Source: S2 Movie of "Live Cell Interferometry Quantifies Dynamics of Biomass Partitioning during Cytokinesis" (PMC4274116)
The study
The authors use live cell interferometry, which measures the phase shift of light passing through a cell to determine its dry mass, to follow how mass is shared between daughter cells during and after division in cultured mouse and human cell lines. They also test drugs that disturb the cytoskeleton.

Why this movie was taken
It is one of four movies of individual mouse L-cell (adherent fibroblast) divisions. No drug is mentioned for this one. Cells grow on silicon at 37°C, imaged with a 20x objective and 530 nm light. There is no fluorescent marker: colour shows the phase signal, which reflects biomass per area; the background is dark blue, but the colour values are not given in the text. Red outlines are the cell boundaries found by automatic watershed segmentation. The dividing pair is centred; other cells are also in view. Single panel, one image every 3 min; the printed clock runs from -285 to 144 min, relative to a reference time set by the authors. Scale bar 20 µm.

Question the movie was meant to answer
How is biomass distributed between the two daughter cells during and after this division?

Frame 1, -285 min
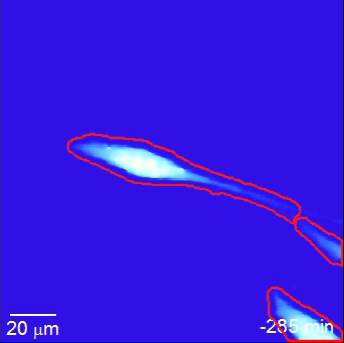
The central mouse L-cell is a single, undivided fibroblast, probably in interphase, since it is still spread and elongated nearly five hours before the clock's zero. Phase shift reports dry mass per area (protein, nucleic acid, lipid), so the signal reflects both how thick and how concentrated the cell is. Most of the mass sits in a spindle-shaped body, with its densest patches near the middle, probably the nuclear region, perhaps with nucleoli. One end tapers briefly, while the other draws out into a process more than 40 µm long that holds little material. In other fibroblasts, microtubules and intermediate filaments support such extensions, and actin and adhesions anchor the tips; a single frame cannot show whether this one is a trailing tail. Its tip meets the outline of a neighbour, and a faint strand runs past the border, so the segmentation may miss a little thin cytoplasm.

Adherent cells normally grow through interphase, release much of their adhesion and round up for mitosis, then an actomyosin ring cleaves them at a plane set by the spindle. The position of that plane, and any cytoplasm moving between the halves before the bridge seals, determines each daughter's share. The experiment weighs the mother first, then asks how evenly that mass is split and how each daughter grows afterwards.

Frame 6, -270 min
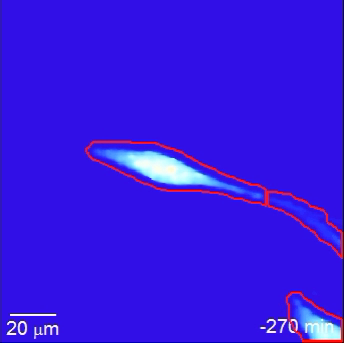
The L-cell stays in its spread, undivided state and keeps its long process; nothing here suggests mitotic rounding. The spindle-shaped body keeps its form and a dense centre, so most of the biomass stays concentrated around the probable nuclear region. The apparent drift is not migration: the neighbouring cell shifts by nearly the same distance, as expected if the view is re-centred on the tracked cell.

The process appears shortened by roughly 20 µm, but the fibroblast has probably not retracted it. Faint cytoplasm continues past the new border, which moves back and forth between images, so the segmentation is reassigning thin material where the two cells' extensions meet. The cell's measured mass could therefore dip slightly without any real loss.

A small thickening now sits along the process near that border. It may be cytoplasm or organelles moving along microtubules, or a membrane swelling, but the phase signal cannot distinguish these.

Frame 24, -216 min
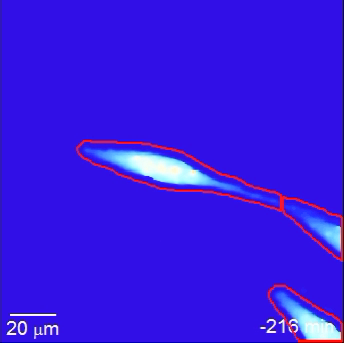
The L-cell is still in its spread, pre-mitotic state, but it has begun to carry its body toward the neighbour. Measured against a speck fixed to the substrate, the dense body advances about 4 µm in 54 min, while the blunt rear end stays within about 1-2 µm of where it was. The rear end only seems to reach outward because the view re-centres on the moving cell. Several dense spots now lie along the body instead of being concentrated mainly at one point. These could be nucleoli, organelle clusters or locally thicker cytoplasm. Mass per area summed over the outline is about 5% higher than at the start, which fits interphase growth, although the shifting border makes this approximate.

The clearer change is in the neighbour it touches. Its faint extension gradually fills into a broad, mass-rich wedge, and the filling holds at a fixed place on the substrate, so it is not re-centring. The neighbour's cell body probably moves toward the tracked cell, or its cytoplasm flows forward. The lower neighbour's inward shift of about 7 µm is different: more than half is re-centring, leaving about 3 µm of real tip advance.

The long process persists, while its border keeps jumping, supporting reassignment over retraction. The earlier thickening does not last as a distinct bulge, consistent with transient redistribution along the process.

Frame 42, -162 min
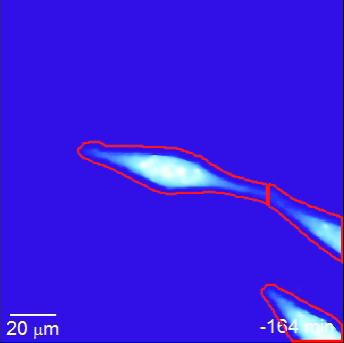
The L-cell is still spread in interphase, but it has shifted its mass within a nearly fixed outline. Between about -190 and -164 min, its blunt end thins into a tapered extension while the tip holds within about 1-2 µm. The dense body becomes shorter, slightly broader and several micrometres closer to the neighbour, and the base of the long process fills in. The cell is probably moving its nucleus and surrounding cytoplasm between two anchored ends. In other fibroblasts, actomyosin and microtubule motors drive such nuclear movement.

Several dense spots persist in the widest region, which fits nucleoli in an interphase nucleus, though organelle clusters remain possible. Their slightly lower peak signal suggests flatter or more evenly spread material, not necessarily lost mass. Early rounding is a weaker explanation, since both extensions remain extended.

The border with the neighbour lies about 6 µm nearer the body, but faint cytoplasm still crosses it, so the long process has not clearly retracted.

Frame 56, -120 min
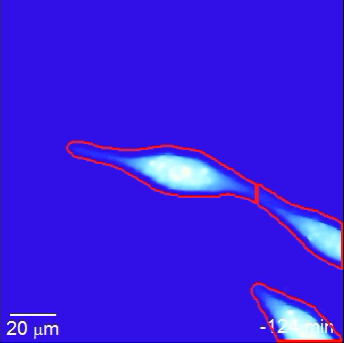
The L-cell carries its body forward along its own axis, toward the neighbour, while its ends stay nearly fixed. Its trailing tip, the border with the neighbour and the lower neighbour's tip all shift back by about 5 µm in the view, as expected from re-centring on the cell. Against those landmarks, the dense body advances 9-10 µm in 40 min, steadily rather than in a jump. The thin tail behind it lengthens, and the base of the long process ahead broadens and fills. This strengthens the earlier idea of movement between anchored ends, probably with actomyosin contraction pulling the nucleus and cytoplasm forward while rear adhesions hold. The long process now behaves as the leading side, not a trailing tail.

Several dense spots persist in a slightly stouter body, fitting interphase nucleoli. Both extensions remain attached, so mitotic rounding has not visibly begun about two hours before clock zero.

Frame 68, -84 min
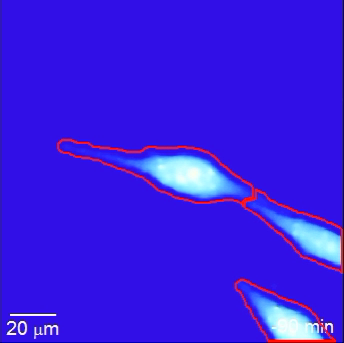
The L-cell keeps moving its body toward the neighbour while its rear stays anchored, and it remains spread in interphase about 90 min before the printed clock's zero. Measured against the trailing tip, the dense spots advance about 7-8 µm in roughly 35 min, close to the earlier pace. The tail left behind is longer and thinner, while the mass crowds toward the contact and the taper in front shortens.

At least two of these spots, a central one and a rear one, keep their spacing as they move. That fits nucleoli carried inside a moving nucleus better than independently drifting organelles. Nucleoli normally disperse as mitosis begins, so their persistence, if that is what they are, suggests prophase has not progressed far.

The body is slightly stouter, with a sharper shoulder where the tail begins. This probably reflects cytoplasm drawn forward by actomyosin contraction; early loss of adhesion is possible, but both ends remain extended. The border with the neighbour shows little net change beyond re-centring and segmentation flicker.

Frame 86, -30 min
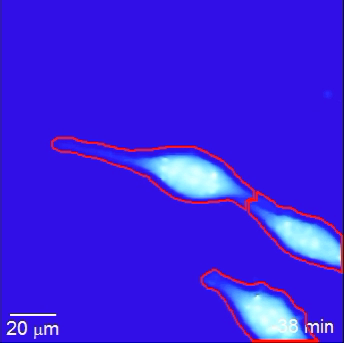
The L-cell keeps pushing forward and then slows, staying spread with no rounding about 38 min before the printed clock's zero. Against a speck fixed to the substrate, the dense body advances about 7 µm by -67 min, at least as fast as before, then only about 3 µm in the next 29 min. Its trailing tip, held until now, comes forward by roughly 5 µm, so the rear adhesions have probably partly let go. The border with the neighbour also moves forward by about 8 µm, and the neighbour's tip gives way as the L-cell's front advances. The late slowing could come from crowding or from weakening traction.

The dominant central dense spot persists until about -55 min, then fades, leaving smaller spots in a more even body. Nucleoli dispersing as prophase begins would look like this, but a flattening or rearranging nucleus could too, so it is only a hint of mitotic entry.

The neighbours' bodies hardly move. Both seem to approach in the view, but their dense edges stay within about 2-3 µm on the substrate, so re-centring on the tracked cell explains it. The lower cell does extend its tip by about 7 µm. Flank bumps on the tracked and lower cells come and go, probably brief actin-driven protrusions or blebs.

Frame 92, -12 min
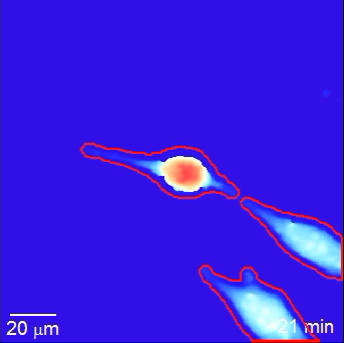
The L-cell is now rounding up for mitosis, about 21 min before the printed clock's zero. Over the first 9 min the body stays spread while its dense spots smooth out. From about -26 min mass per area climbs, and in the last few minutes the spindle-shaped body contracts into a compact core roughly 20 by 15 µm. This strengthens the earlier hint that fading spots meant nucleoli dispersing in prophase.

The cell gathers existing mass into a taller, smaller footprint; it need not have gained any. In other mitotic cells, adhesions disassemble while RhoA-driven cortical actomyosin and osmotic pressure round the body. The core's very sharp edge may partly reflect phase correction.

Both ends draw in, the rear by about 12 µm and the front by about 6, breaking the measured contact with the neighbour. Thin tethers remain, probably retraction fibres, which can orient the spindle. No furrow is visible yet.

The lower neighbour, still spread, raises a short flank protrusion.

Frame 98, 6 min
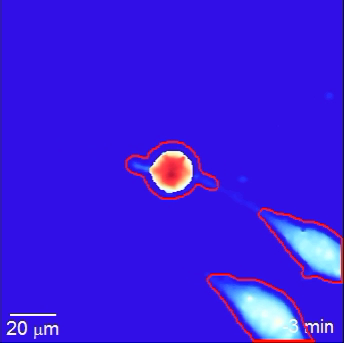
The L-cell completes its rounding and then holds as a sphere-like mitotic cell, three minutes before the printed clock's zero. The oval core becomes nearly circular, about 18 µm across. Its mass per area rises mostly in the first 6-9 min and then levels off, as expected once cortical tension and internal pressure balance. The rear tail shortens from about 45 to 20 µm from the cell's centre, fast at first and then slowing, so its cytoplasm is probably drawn into the body.

The front arm shrinks to a stub, and the gap between the core and the neighbour roughly doubles, yet a faint strand still spans it. The contact break I described earlier was therefore not complete: this is probably a retraction fibre too thin to segment reliably.

In other cells, this steady rounded phase gives the spindle room to align chromosomes. The denser centre could include chromosomes, but no metaphase plate is resolved. No furrow is visible, so the mother's mass is still undivided.

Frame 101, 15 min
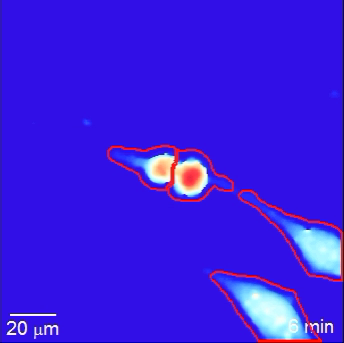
The L-cell divides: within one 3-min step the mitotic sphere lengthens to about 22 by 16 µm along the old interphase axis, probably as the anaphase spindle elongates. By the next image, at 3 min on the printed clock, it is cleaved across that axis into two lobes. The alignment fits, but does not prove, retraction fibres having oriented the spindle, as they do in other cells (PMC7614879). Presumably an actomyosin ring cut the furrow; the touching outlines do not show whether a cytoplasmic bridge still joins the daughters.

The split is unequal from the first two-lobed image. The front daughter, facing the neighbour, has both the larger core (about 15 versus 13 µm) and the higher mass per area. Summed over each outline, and reading the display scale as linear, she holds about 57% of the pair's mass, and 61% by 6 min. The mother's summed mass stayed nearly constant while her peak doubled during rounding, which supports reading the scale this way. Phase-correction flaws in such steep cells probably cause much of the scatter. Dense patches in each lobe may be segregated chromosomes.

The rear daughter already refills its tail, with its tip reaching about 9 µm outward in 3 min. This early respreading probably contributes to its falling peak signal. The strand to the neighbour thickens, and the neighbour's outlined tip advances about 12 µm along it, suggesting fresh protrusion plus segmentation finally capturing the strand.

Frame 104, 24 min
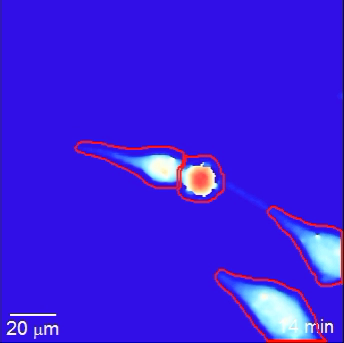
The two daughters leave mitosis at different paces. The rear daughter respreads while the front one stays round and compact. Over about 8 min on the printed clock, the rear tail grows fairly steadily, its tip going from about 23 to 37 µm from the daughter's core. It follows the mother's former tail direction, so cytoplasm is probably refilling along retraction fibres. Her mass per area falls at its peak, but her summed mass does not, so this is thinning into the tail and not loss.

The cores move about 4 µm apart, and against the substrate both take part, each shifting about 2 µm away from its sister. Signal remains between them, but an intact bridge is not resolved. Small changing bumps on the front daughter may be cortical blebs or phase-correction flaws; her peak falls mostly at the end. She still holds roughly 56-61% of the pair's summed mass.

The strand to the neighbour persists while its outline is repeatedly reassigned, so the neighbour's earlier 12 µm advance was probably mostly segmentation. This also makes the front daughter's measured mass slightly uncertain.

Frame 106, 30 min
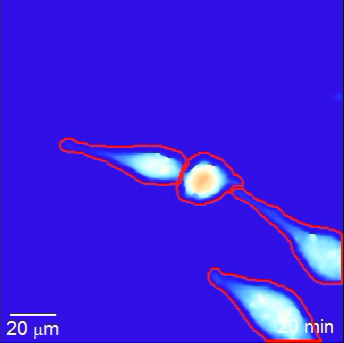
The front daughter now begins to respread, following her sister after a delay of several minutes. Her peak mass per area falls mainly in the first 3 min while her core widens from about 13 to 16 µm, so she is probably flattening as mitotic cortical tension relaxes rather than losing mass. Only in the last step does she push out a wedge of cytoplasm roughly 8 µm long toward the neighbour, near the old strand, probably by actin-driven protrusion along a retraction fibre. Her ragged edge smooths as she flattens, which favours phase-correction flaws over blebs, though subsiding blebs are possible.

The rear daughter keeps elongating: her tip gains about 7 µm, more slowly in the second step, and her body thins and evens out. The daughters remain in contact, but a bridge is still not resolved.

The neighbour's border jumps about 17 µm up the strand. Segmentation explains much of this, but the strand also gains signal, so some cytoplasm has probably entered it.

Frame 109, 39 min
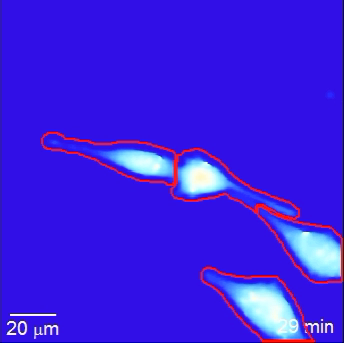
The front daughter now respreads in earnest, sending a thin process toward the neighbour as her rounded core becomes a wedge. Her outlined tip goes from about 17 to 45 µm from her core in 9 min, slowly at first, then roughly 11 µm per step. The outline exaggerates some of this, but a mass-bearing ridge really does now run beside the neighbour's extension. It follows the mother's former front arm, so actin protrusion is probably refilling retained retraction fibres. Her falling peak again fits flattening, with cytoplasm moving into the process.

The neighbour's outlined extension shortens by about 16 µm as the daughter's lengthens. Much of the strand therefore probably belonged to the daughter, and the neighbour's earlier advance along it was largely misassignment.

The rear daughter's tip gains only a few micrometres, mostly in the last step. The daughters' cores move about 5 µm farther apart, in opposite directions relative to the neighbours, as expected if both are pulling outward. They still touch, so abscission cannot be judged.

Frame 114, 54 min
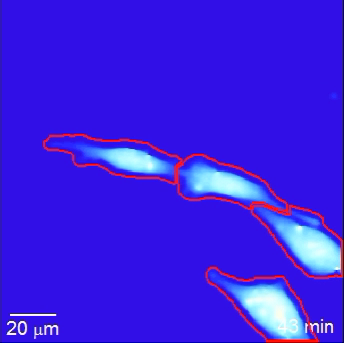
The front daughter completes her change from a rounded wedge to a spread, spindle-shaped fibroblast. Her dense body lengthens by about half, from roughly 18 to 27 µm, and narrows while her inner end stays nearly fixed, so the bulk of her cytoplasm flows forward by about 8 µm toward the process. Her peak falls to near her sister's level, as expected from flattening. Summed over her outline she still holds about 56% of the pair's mass, so the unequal share made at cleavage persists through respreading.

The process beside the neighbour flickers in signal and its outline is repeatedly reassigned, finally to the neighbour. It probably still belongs to the daughter, so her measured mass may be slightly underestimated.

The rear daughter changes mode: her tip stalls, but her body moves about 6 µm outward, and late on her tail fills and broadens with a small flank protrusion. This resembles the mother's movement of mass toward an anchored end. Her inner end narrows to a taper reaching her sister, possibly a stretched cytoplasmic bridge, but continuity and abscission remain unresolved.

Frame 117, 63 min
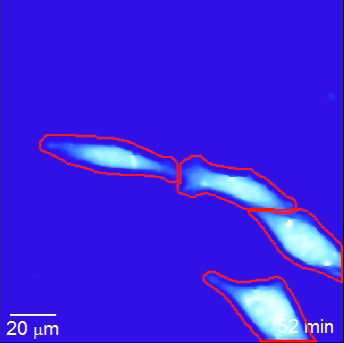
The daughters now migrate apart as two spread fibroblasts. Both carry their dense bodies outward while their inner ends remain in contact, so the bodies separate by roughly 12-15 µm in 9 min. Against the substrate they share this almost equally, each moving about 6-7 µm. The rear daughter's tip gains only 1-2 µm meanwhile. Much as the mother did, but faster, each probably uses actomyosin to pull cytoplasm toward an anchored leading end. The rear daughter's flank protrusion briefly thickens into a knob, then merges into the filling tail.

The front daughter leaves a thin, two-cornered inner end that suggests lingering adhesions. Faint signal reaches the shared border from both sides, but a bridge or abscission still cannot be resolved.

The process beside the neighbour draws back into a knob within 3 min and then fades, probably by retraction or by merging into the neighbour's signal; its ownership remains uncertain. The neighbour's body meanwhile moves about 3 µm toward the daughters, crowding the contact.

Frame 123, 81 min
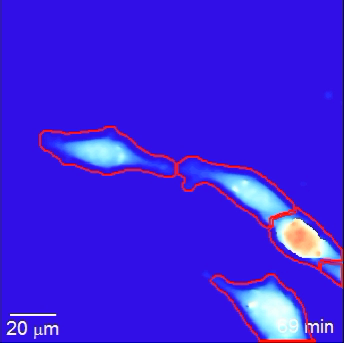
The neighbour, not either daughter, now appears to enter mitosis. Its mass per area first rises across the body at about 66 min on the printed clock, and by 69 min its spread wedge has contracted into a dense oval core about 20 by 13 µm. This closely repeats the mother's rounding, so existing mass is probably being gathered by cortical actomyosin as adhesion weakens. No furrow is visible.

The neighbour's near tip withdraws by roughly 12 µm. The front daughter's outlined end takes over part of that space, either by spreading into it or because thin cytoplasm was reassigned, so her measured mass is less certain here.

Both daughters keep hauling their bodies apart. The front daughter's body advances about 8 µm, leaving a thin inner tail and short side prong. The rear daughter's body moves about 5 µm toward her fixed tip, becoming shorter and broader. Their contact narrows as the inner tails thin, but a bridge or abscission is still unresolved.

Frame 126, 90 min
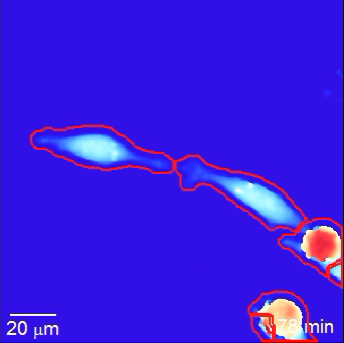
Two nearby cells are now rounded, while the daughters keep spreading. The touching neighbour completes its rounding: its oval core becomes nearly circular, about 17 µm across. Its mass per area rises mostly in the first 3 min, then levels off, as the mother's did, strengthening the mitotic reading. The lower neighbour gains signal while still spread, then within the last 3 min contracts into a similar dense core and withdraws its process by roughly 20 µm. It is probably entering mitosis too. Shared cycle timing or coincidence could explain this clustering. Neither cell shows a furrow.

The front daughter's leading end advances several micrometres into the vacated space, but her dense spots move only 1-2 µm, so she mainly lengthens forward. A thin side prong passes from her outline to the neighbour's; it is probably the neighbour's residual process, so some of her earlier gain was misassignment.

The rear daughter's body slows, while her tip resumes extending by about 4 µm. The inner tails still meet, with abscission unresolved.

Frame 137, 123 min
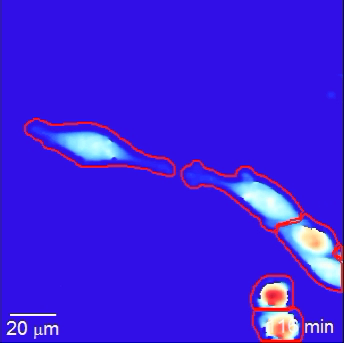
The daughters come apart at the level this image can resolve. Their inner tails still touch at 98 min on the printed clock, show a sliver of space by 104, and sit about 2-3 µm apart by 116. This is the first evidence favouring completed abscission, although a bridge too thin to detect could remain. Each tail end pulls back little, and both bodies have slowed to a few micrometres over this half hour, so the fast outward hauling is over. The front daughter raises a small flank protrusion late on.

Both neighbours prove to have been mitotic. The touching one stays spherical until 90 min, then appears as two lobes by 92. Its near lobe flattens and loses peak signal by 116, probably respreading like the tracked daughters. The lower one is still a single sphere at 107 and is split in two by 116, the next image.

The side prong I assigned to the touching neighbour now looks continuous with another spread cell alongside it. By 116 one outline joins that cell to the new lobe, so that outline's mass cannot represent a single cell.

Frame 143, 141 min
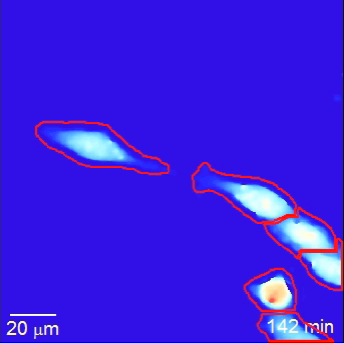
The daughters now behave as two separate interphase-like fibroblasts, and their hauling apart has ended. The rear daughter's body stays put, while the front daughter's body drifts back about 4-5 µm toward her sister on the substrate, perhaps displaced by the neighbour's respreading lobe. Their gap widens to about 7 µm, narrows to about 3 µm by 133 min on the printed clock, then reaches about 10 µm by 142. Such reversals suggest that the tail ends independently extend and retract. This strengthens the case for completed abscission, although faint material beyond the rear daughter's tail means segmentation exaggerates the last jump.

The rear daughter shortens by about 7 µm from both ends, probably by releasing weak adhesions, while her dense body holds its form. The front daughter's flank protrusion subsides within 3 min, and her inner end fans into two corners.

The touching neighbour's lobe keeps flattening and is outlined apart from the adjoining cell again. In the lower pair, one daughter loses peak signal and respreads first; her sister stays round through 133 min, then pushes out a corner by 142 while her core has barely flattened. As in the tracked pair, sisters leave mitotic rounding at different times.

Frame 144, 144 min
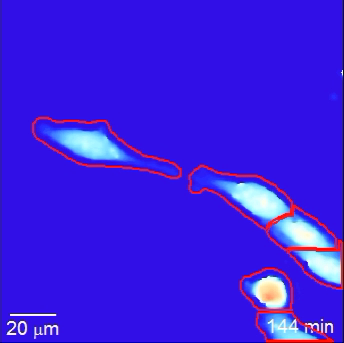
The rear daughter re-extends her inner tail toward her sister, while both daughters' bodies stay put. The whole view shifts by just over 1 µm; against that, her tail tip gains about 6 µm and the gap closes from 10 to roughly 4 µm. Faint material already lay beyond the old border, so part of this is thin cytoplasm being recaptured by the segmentation, and part may be actin-driven protrusion. With no visible strand crossing the gap, completed abscission remains the better reading.

The front daughter barely changes, although her border with the neighbour's lobe is redrawn. She ends with the higher mass per area and a similarly long but wider dense body. Summed over the outlines, she holds about 55% of the pair's mass to her sister's 45%, so the unequal split made at cleavage is still there more than two hours later. The gap has narrowed slightly, mainly because the rear daughter's summed mass has risen by about 5% since respreading.

In the lower pair, the late sister's core looks round, her small side protrusion persists, and her densest spot softens, so her respreading is only beginning.

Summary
An adherent fibroblast gathers its mass for mitosis, splits it unequally with a cleavage furrow, then re-anchors each half. On the printed clock, the L-cell stayed spread from -285 min and carried its dense body nearly 40 µm along the substrate toward a neighbour, fastest between about -160 and -70 min, probably by actomyosin pulling. Its rear end held until about -90 min, then came partly forward. Its summed mass meanwhile rose by very roughly 20%, in line with interphase growth. Dense spots, possibly nucleoli, faded after about -55 min. From about -26 min it drew existing mass into a rounded core, nearly circular by -3 min, while thin strands, probably retraction fibres, persisted. It lengthened at 0 min and was cleaved into two lobes by 3 min.

The rear daughter respread first; the front one was still round at 14 min and flattened from about 17 min. By 52 min both were spread and hauling their bodies apart at similar speed. A gap was clear by 116 min, favouring completed abscission. It then fluctuated, remaining open at 144 min. The touching and lower neighbours also rounded and divided, by about 92 and 116 min.

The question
The division is modestly unequal, and stays so. Reading the display scale as linear and summing mass per area over each outline, the front daughter holds about 57% of the pair's mass and the rear about 43% once the rear has respread and the front is flattening (17-29 min). The share scatters between about 56 and 61% in the first minutes after cleavage, probably because phase correction is least reliable in steep, rounded cells. By 144 min it is about 55 to 45. Two things support the reading: the mother's summed mass changed by only a few percent while her peak doubled during rounding, and the daughters together weigh within about 5% of her. The paper's movie of a symmetric division, measured the same way, gives about 51 to 49.

Later falls in peak signal accompany flattening, not mass loss. The slight narrowing comes from the rear daughter's summed mass rising by about 5% while the front's stays flat, but shifting boundaries with the neighbours could hide growth in the front daughter. The values are relative, not picograms, and transfer through a bridge before abscission cannot be seen directly.

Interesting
1. Sisters respread at different times, in the tracked pair and the lower pair. In the tracked pair the lighter sister spread first. Adhesion geometry, inherited material or size could set the delay. The timing difference is fairly certain; its cause is not. Test many pairs on micropatterns with adhesion and myosin reporters, comparing delay with integrated mass.

2. The daughters spread along the mother's former rear tail and front arm. In other cells, daughters respread along retraction fibres into the mother's footprint (PMC7614879), so the same probably happens here. The shared axis is clear, but fibre guidance is not shown. Label membrane and integrins, then sever one side's fibres by laser during mitosis and see whether spreading is redirected and whether the mass share changes.

3. Two neighbours divided within about two hours of the tracked cell. Shared ancestry, local signalling or coincidence could explain this. The divisions are clear; coordination is speculative. Track lineages with a cell-cycle reporter and compare nearby cells with randomly paired cells, with and without contact.

